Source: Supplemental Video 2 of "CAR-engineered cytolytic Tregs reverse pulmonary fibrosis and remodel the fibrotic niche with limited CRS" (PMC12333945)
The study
The authors engineer mouse regulatory T cells with a chimeric antigen receptor against FAP1, a surface protein of activated fibroblasts (CAR-cTregs), and test how they act on fibroblasts in culture and in mice with bleomycin-induced lung fibrosis.

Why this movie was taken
It is one of three movies (Videos 1-3) of CAR-cTregs cultured with activated fibroblasts; Video 4 shows cTregs without the receptor. Green: GFP-expressing primary mouse lung fibroblasts, activated with TGF-β1 (aFibs). Red: CAR-cTregs labelled with the dye DiD. About 1 fibroblast to 5 T cells, 37°C, 96-well plate, high-content imaging with a 63x lens. The white arrow is said to mark an aFib. Single panel; scale bar 50 µm. The supplement says imaging lasted 6 h; no clock is printed and the frame interval is not given. The methods mention several fields per well; whether this file stays on one field is not stated.

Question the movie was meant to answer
How do the red T cells and the green fibroblasts behave towards each other over the imaging period, and does the state of the fibroblasts change?

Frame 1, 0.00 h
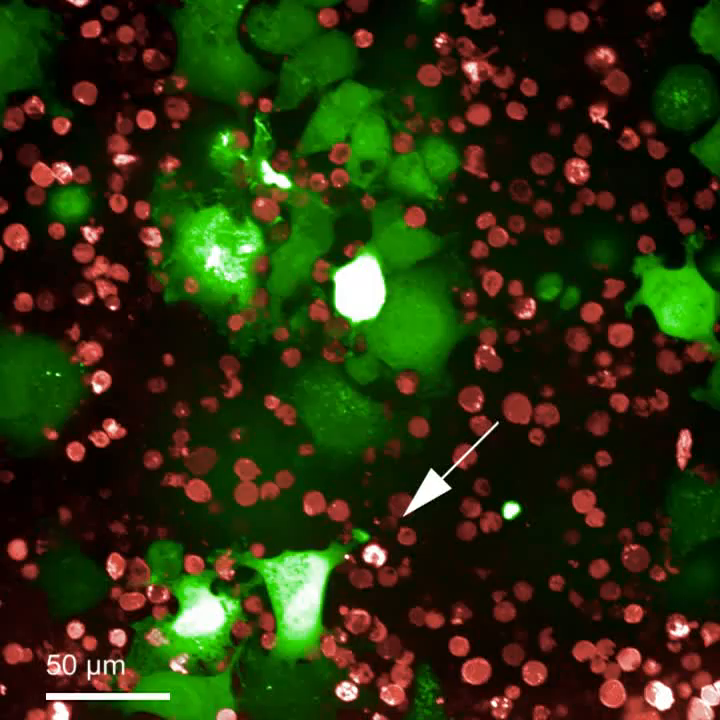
Two cell populations share this culture: adherent lung fibroblasts carrying GFP, pushed by TGF-β1 towards the contractile, matrix-producing state that drives scarring, and DiD-labelled regulatory T cells. Tregs normally restrain immunity through cytokines and contact-dependent signals. Here their CAR should redirect them to FAP1 on activated fibroblasts, and binding should trigger T-cell signalling without peptide-MHC recognition. The movie probes whether they then settle on fibroblasts, and whether those cells stay spread, become quieter, or are damaged; Tregs can also be cytotoxic in some settings.

At the start, most fibroblasts are still attached and spread. The cell near the arrow holds concave edges between anchored corners, as expected of a cell pulling on its adhesions, and its GFP-filled cytoplasm is continuous apart from small dark spots, probably vesicles or other organelles that exclude GFP. One of its processes ends close to several T cells, including a strongly DiD-labelled one. The T cells are mostly round, about 8–10 µm across, and as plentiful in fibroblast-free areas as beside fibroblasts, so no clear targeting shows yet. The culture is not uniformly healthy: a compact, intensely GFP-bright cell and small GFP-positive bodies may already be rounding or dying, so later losses must be judged against this baseline.

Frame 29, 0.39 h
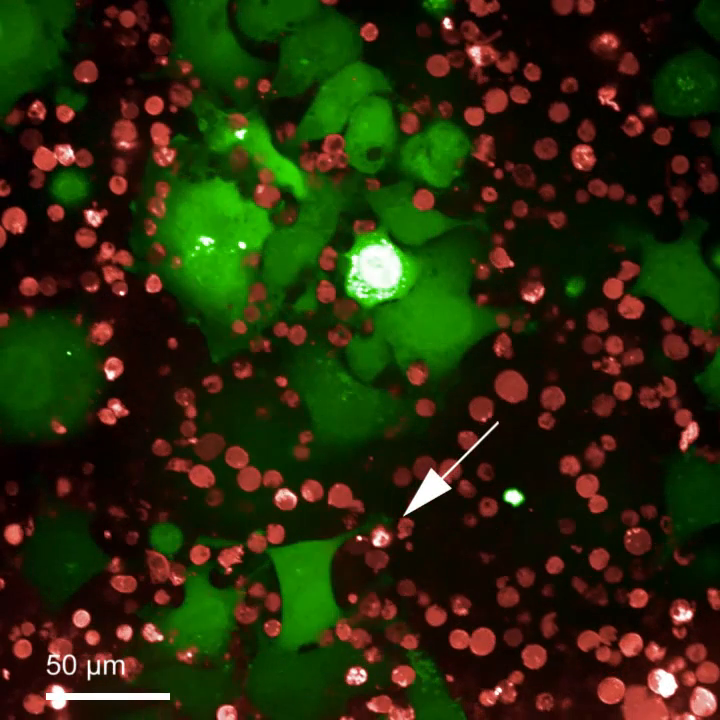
The brightest fibroblasts lose much of their GFP signal but stay attached, so this looks more like flattening, a lower focal plane or bleaching than killing; the whole field also slides by about 6 µm, so focus probably moved too. The cell near the arrow keeps its concave, anchored outline, and its cytoplasm now looks even, without the earlier dark spots. Its neighbour dims alongside it, as does a fibroblast at the opposite side of the field, in two steps, while many dimmer fibroblasts change little. In the upper cluster, a dense, ragged GFP-bright body gives way to a smooth, elongated shaft, and the large central fibroblasts show broader, more pointed edges, both consistent with spreading. Severe membrane rupture should have emptied cells of soluble GFP, though a partial leak cannot be excluded.

The compact cell does not shrink: its bright area stays near 470 µm², and as the glare eases a smooth, round nucleus appears inside granular perinuclear cytoplasm, which is no evidence of dying. The Tregs are still mostly round and spread throughout the culture. A strongly DiD-labelled one remains by the arrowed cell's process, but proximity alone does not show CAR engagement.

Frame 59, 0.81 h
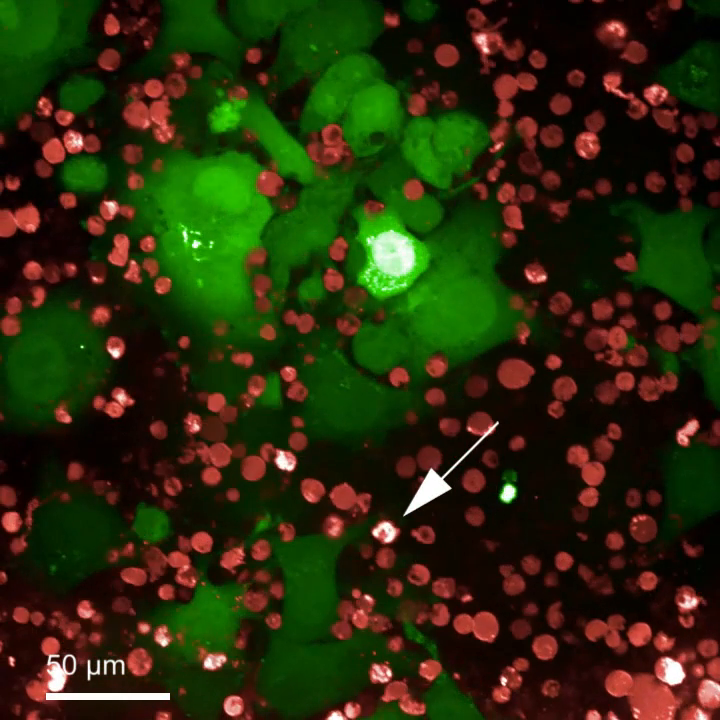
One fibroblast is now remodelling an end of its body, while most of the others stay spread and attached. The elongated cell in the upper cluster loses the thin, ragged veil around its tip, and a lobed, granular GFP-filled knot stands there by 0.72 h as its shaft stays smooth. This fits local retraction with blebbing, where actomyosin pressure pushes membrane off the cortex, although the focal plane shifts at the same moment and the knot may be the ragged GFP-bright piece present there from the start. A Treg sits against that end, but it was there before the change, so contact alone does not show a CAR-driven attack.

The arrowed cell dims further and its process toward the bright Treg is fainter, yet its anchored, concave body persists. Rounded nuclei stand out in large neighbours, probably because soluble GFP fills these thicker regions and the focal plane has shifted. The compact bright cell has not collapsed; its granular cytoplasm broadens around the nucleus as it flattens. A few more Tregs gather beside the arrowed cell, but most remain round and scattered. New images come only about every 8–9 minutes, so changes that look abrupt may have been gradual.

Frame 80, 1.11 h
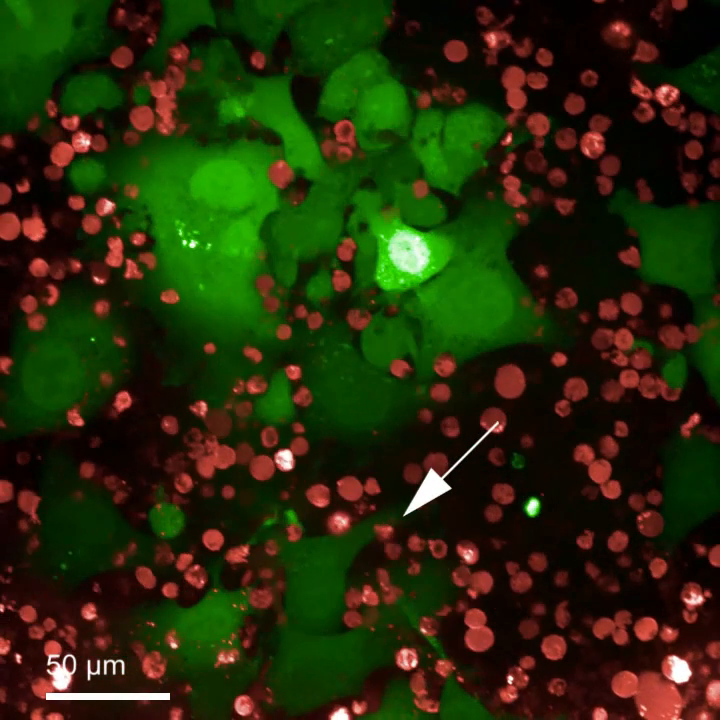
The fibroblasts are holding their adhesions and some are spreading again, the opposite of progressive collapse. The arrowed cell's process, faint at 0.81 h, is now a broad, continuous arm curving up to the strongly DiD-labelled Treg beside it. That fits protrusion along the substrate, although a lower focal plane would also reveal a thin arm that was already there. The Treg's signal dims and its outline flattens where they meet. It could be tilting, moving out of focus or spreading against the fibroblast, so a CAR synapse is not established.

The compact bright cell gains angular corners and a smoother rim, so it is spreading. In the upper cluster, the blebbing knot breaks into a few lobed pieces and then fades as the adjoining shaft fans out, suggesting that the shaft respreads and leaves the pieces behind. A bright GFP-positive body separates from its faint partner, probably as loose debris. A faint DiD-positive haze begins along the arrowed cell's far edge. Most Tregs stay round and scattered, with no clear general recruitment to fibroblasts.

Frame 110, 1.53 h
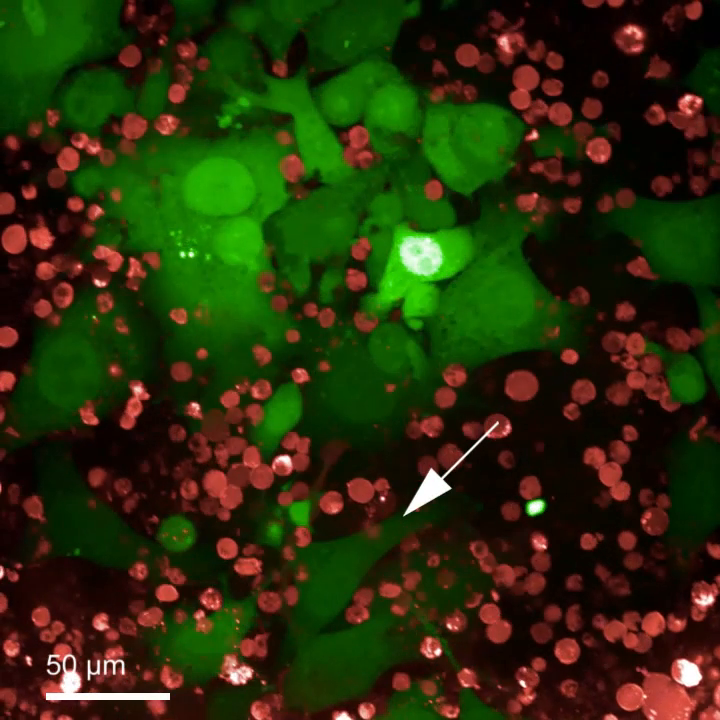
The arrowed fibroblast is repolarising rather than collapsing: over successive images its arm lengthens past the arrow while its opposite end narrows, turning a broad, anchored body into a slanted, elongated one. This supports real protrusion at one end with retraction at the other, more than a focal shift alone. The strongly DiD-labelled Treg beside the arm blurs and fades to a smudge, probably leaving the focal plane, so no stable synapse can be claimed.

Along this cell's far edge, a thin DiD-positive spindle about 70 µm long stands out by 1.14 h, but its lower half is almost gone by 1.4 h and only a thin upper strand is left. It is too long for a typical Treg, so it is probably a GFP-low fibroblast carrying transferred dye or labelled membrane, caught briefly in the focal plane; DiD alone therefore does not prove Treg identity. A small GFP-bright fibroblast, about 11 µm long, comes into view among Tregs at the same edge.

The compact bright fibroblast broadens on one side and extends rounded lobes from another, which argues for active cortex and adhesion. In the upper cluster, lobed GFP pieces remain beside the fanned shaft, so they were probably shed or left by retraction. Most Tregs stay round and scattered.

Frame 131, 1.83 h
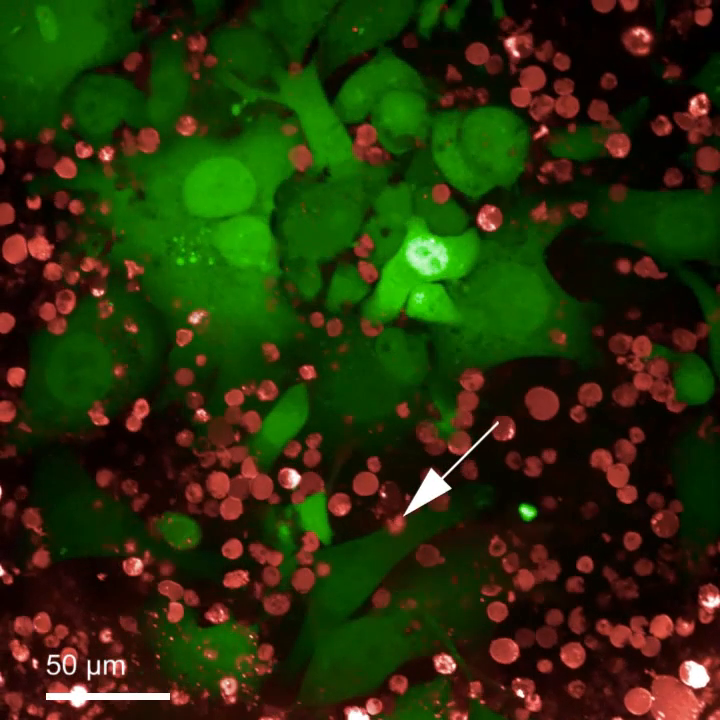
The fibroblasts keep extending and reshaping, with no sign of wholesale loss. The arrowed cell holds its slanted body and its arm now reaches further past the arrow, supporting continued protrusion. A ragged DiD-positive body, only a smudge on the arm's edge at 1.53 h, sharpens by 1.69 h and stays there. It is probably a Treg returning to focus, perhaps the earlier bright one, and its persistence fits adhesion to the fibroblast. The arm beside it neither blebs nor retracts, so any contact is not visibly damaging so far. At the arrowed cell's far edge, the small GFP-bright fibroblast lengthens from about 11 to 20 µm among Tregs already around it, which fits spreading on the substrate.

Below the upper cluster, a pointed GFP-positive process becomes visible and ends among several Tregs that were already there, so the fibroblast probably reached them rather than recruiting them. Its tip later looks broader and blurred. The compact bright fibroblast's rounded lobes become smooth, angular sheets, one set off by a dark cleft; this suggests spreading, though a second, overlapping cell is possible. Only a faint strand of the DiD-positive spindle remains. Most Tregs remain round and scattered.

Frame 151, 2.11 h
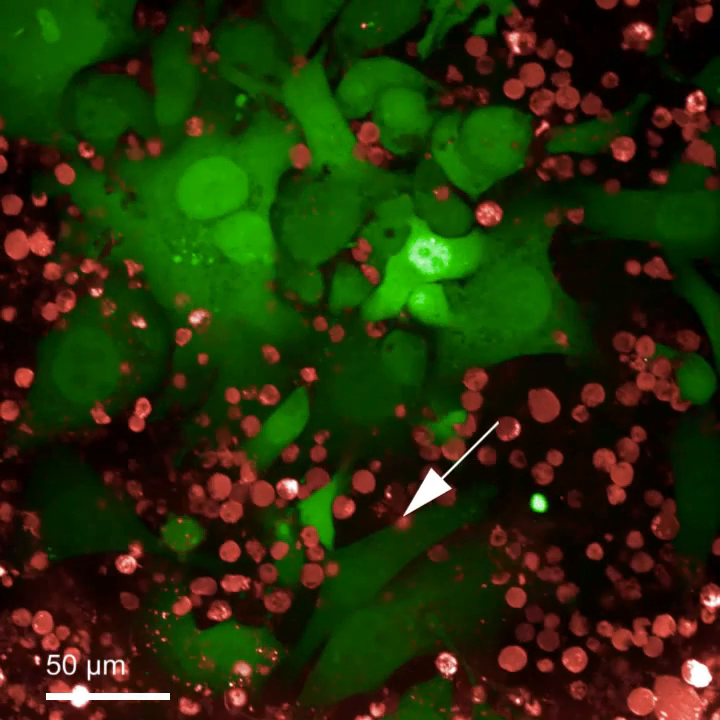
A few fibroblasts are now changing shape while most stay spread, and two of these cells carry DiD-positive specks. A small GFP-positive cell among the Tregs goes from oval to nearly round by 2.01 h, then grows short, ragged projections by 2.11 h. This fits loss of adhesion with cortical blebbing, though partial respreading is possible. A fibroblast below it holds its spread area at about 1,100–1,200 µm²; its GFP-filled centre looks brighter and its margin dimmer, as in a flat cell with a thick middle, and specks lie mainly over that thin margin. The bright, granular Tregs over it at 2.01 h are largely out of view by 2.11 h. The specks are probably T-cell membrane or debris stuck to or taken up by fibroblasts; they were present beforehand and do not prove CAR-driven attack.

The arrowed cell keeps its slanted body and long arm. The DiD-positive body on the arm brightens, then shrinks to a faint smudge, weakening the earlier case for stable adhesion. Its bright GFP-positive neighbour sharpens into pointed corners, and the process among Tregs broadens into an irregular sheet, both suggesting active protrusion. Most Tregs remain round and scattered.

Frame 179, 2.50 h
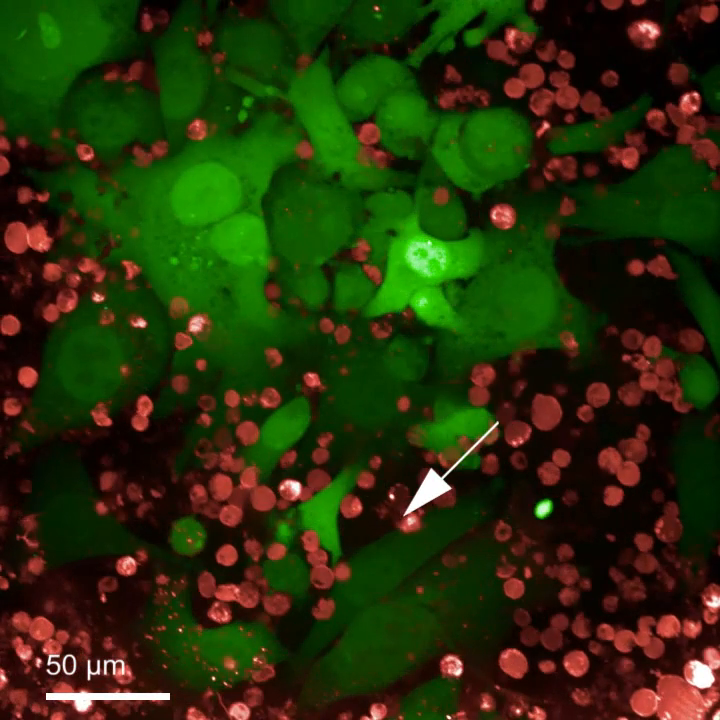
Fibroblasts keep pushing out and pulling in their edges, and one now spreads directly among Tregs. The process in the Treg cluster near the arrow's shaft widens by 2.30 h, then by 2.43 h becomes a broad sheet overlapping several T cells that were already there. Its margin is probably advancing over or beneath them, although a focal shift may exaggerate the jump. In the upper cluster, the ragged GFP-filled end opens into finger-like branches with rounded tips, which fits retraction fibres or blebbing protrusions.

The arrowed cell keeps its long, slanted form. The DiD-positive body on its arm returns as a bright, granular mass in the same place, so its earlier fading was probably focus-related and lasting attachment is again plausible, though not proof of CAR signalling. The small rounded cell loses its projections and becomes rounder, arguing against respreading. The fibroblast below it stays spread over about 1,000 µm², with GFP continuous beneath its specks, so carrying T-cell material has not made it collapse. Most Tregs remain round and scattered.

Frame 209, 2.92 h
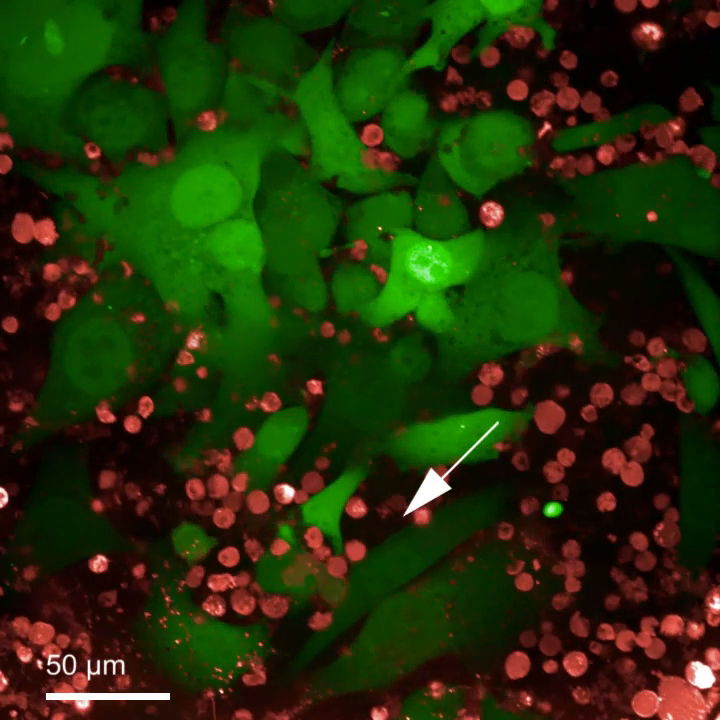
Fibroblasts among the Tregs are reshaping rather than dying, and one small cell shows the closest overlap with T-cell material so far. By 2.71 h this cell, beneath the pointed bright fibroblast, widens beside a hazy DiD-positive disc; by 2.85 h two dim DiD patches, each slightly larger than a Treg, overlap its GFP-filled body and edge. Tregs may be flattening on it, or it may be spreading over or taking up T-cell material; stacked, out-of-focus cells could look the same. Its GFP persists, so no lysis is evident.

The ragged sheet in the Treg cluster resolves into a smooth spindle about 60 µm long, consistent with polarised elongation. The small rounded cell regains ragged projections and becomes angular, so the 2.50 h argument against respreading was premature, though blebbing still fits. The arrowed cell keeps its form; the DiD-positive body on its arm flickers, then sits a few micrometres farther along, favouring loose contact. Most Tregs stay round and scattered.

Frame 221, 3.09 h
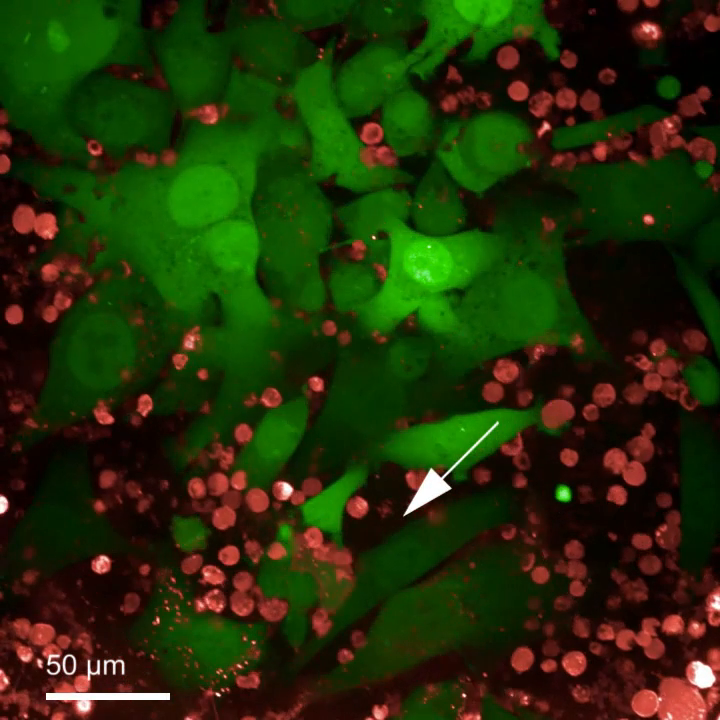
The closest overlap between fibroblast and T-cell material is becoming more extensive, with no sign of lysis so far. On the small cell beneath the pointed bright fibroblast, the two smooth DiD patches give way to a broad, lobed, granular mass, while the cell keeps its GFP and shows a tapered process at its lower end. Tregs are probably clustering or flattening on it. Membrane uptake or stacked cells remain possible, and CAR signalling cannot be read from overlap.

The fibroblast beside the arrow's shaft narrows toward one end, and by 3.09 h its GFP-positive tip extends under a large DiD-positive cell that was already there, again suggesting that the fibroblast reached the T cell. Other associations do not last: the DiD body on the arrowed cell's arm fades to a smudge, and a bright Treg over the central fibroblasts is gone by 3.09 h. Two round GFP-positive bodies appear abruptly among Tregs in the upper cluster's surroundings, perhaps detached cells or fragments drifting into focus rather than new killing. Most Tregs remain round and scattered.

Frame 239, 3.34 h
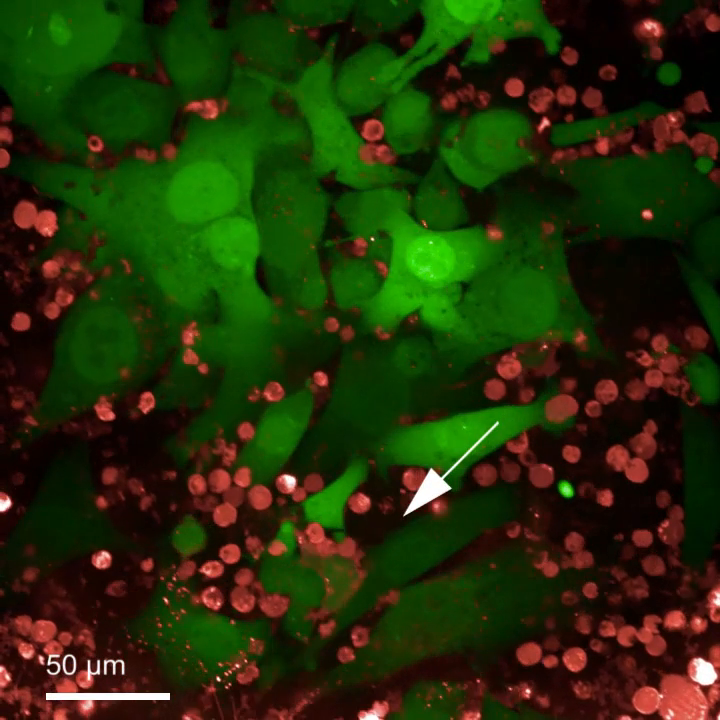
Fibroblasts keep remodelling their edges under sustained T-cell overlap, without visible lysis. On the small cell beneath the pointed bright fibroblast, the granular DiD-positive mass becomes smoother and blends with GFP, while round Tregs remain along its upper rim. Its lower process fades, so it may be retracting or leaving focus. Flattened Tregs, membrane transfer or stacked cells all still fit. The fibroblast beside the arrow's shaft keeps GFP on both sides of the large DiD-positive cell, making this a lasting overlap.

Several Tregs appear together along that fibroblast's lower edge at 3.26 h, just as the DiD body on the arrowed cell's arm brightens. This simultaneity favours a focal shift over recruitment, although settling T cells could contribute. In the upper cluster, one fibroblast's branches thin into long strands, probably retraction fibres, and its neighbour shows a slender new process. The compact bright fibroblast's lower sheets become lobed again, consistent with reversible edge activity. The small ragged cell smooths, so its projections were transient. Most Tregs remain round and scattered.

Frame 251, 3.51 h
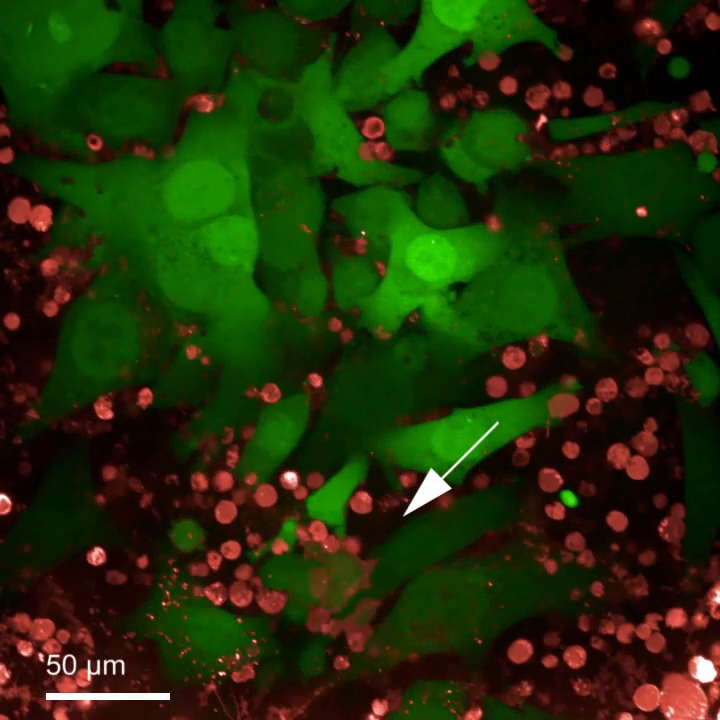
The fibroblasts stay attached and GFP-filled while overlap with T-cell material grows on the small cell beneath the pointed bright fibroblast. There the smooth DiD-positive patch becomes lobed and ragged by 3.51 h and extends down the cell's lower side, reaching about 35 µm, too large for one ordinary Treg. It now also lies on both sides of the arrowed cell's thin trailing tail, which stands out as a GFP-positive strip without DiD between two lobes. Several Tregs flattening together, or their membrane spreading over fibroblasts, would fit; stacked cells remain possible. The small cell's GFP persists but is dim beneath the mass, so lysis is neither evident nor fully excluded.

The fibroblast beside the arrow's shaft keeps its large DiD-positive partner, and GFP on its lower flank thins, so the contact lasts without visible damage. In the upper cluster, a broad, smooth process replaces the strands seen at 3.34 h, so that retraction was reversible or exaggerated by focus. A round GFP-poor area about 15 µm wide appears among the large fibroblasts, perhaps a vacuole or an overlapping cell. Most Tregs remain round and scattered.

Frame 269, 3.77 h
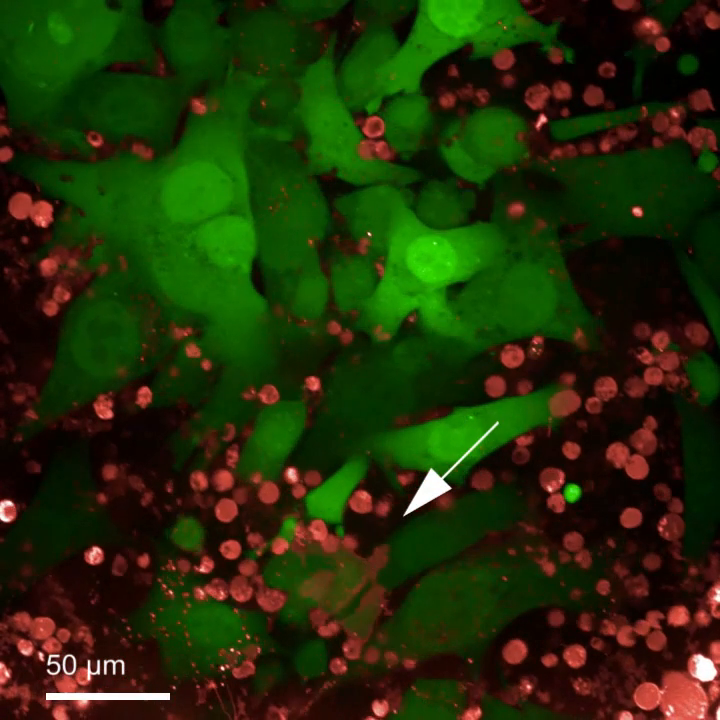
The fibroblast with the closest T-cell overlap keeps its soluble GFP, weakening the 3.51 h concern about hidden lysis. On this small cell beneath the pointed bright fibroblast, the ragged DiD-positive mass changes by 3.68 h into thin, smooth-edged sheets, and GFP now shows more broadly beneath and beside them. The sheets almost close over the arrowed cell's tail, now a narrow strip without DiD, while that cell's main body lies beyond them as a blunt slab. Such broad, angular sheets look less like stacked round Tregs and more like DiD-labelled membrane spread over a fibroblast, or a flattened cell carrying the dye; a focal shift could contribute.

The fibroblast beside the arrow's shaft stays in contact with its large DiD-positive partner, with no GFP visible beyond it, so the contact lasts but the cell is not yet growing past it. The upper cluster's margin becomes spiky and the small rounded cell ragged again, consistent with continuing cortical activity. The round GFP-poor area loses its crisp outline, making a stable vacuole less likely. Most Tregs stay round and nearly stationary, with no general recruitment.

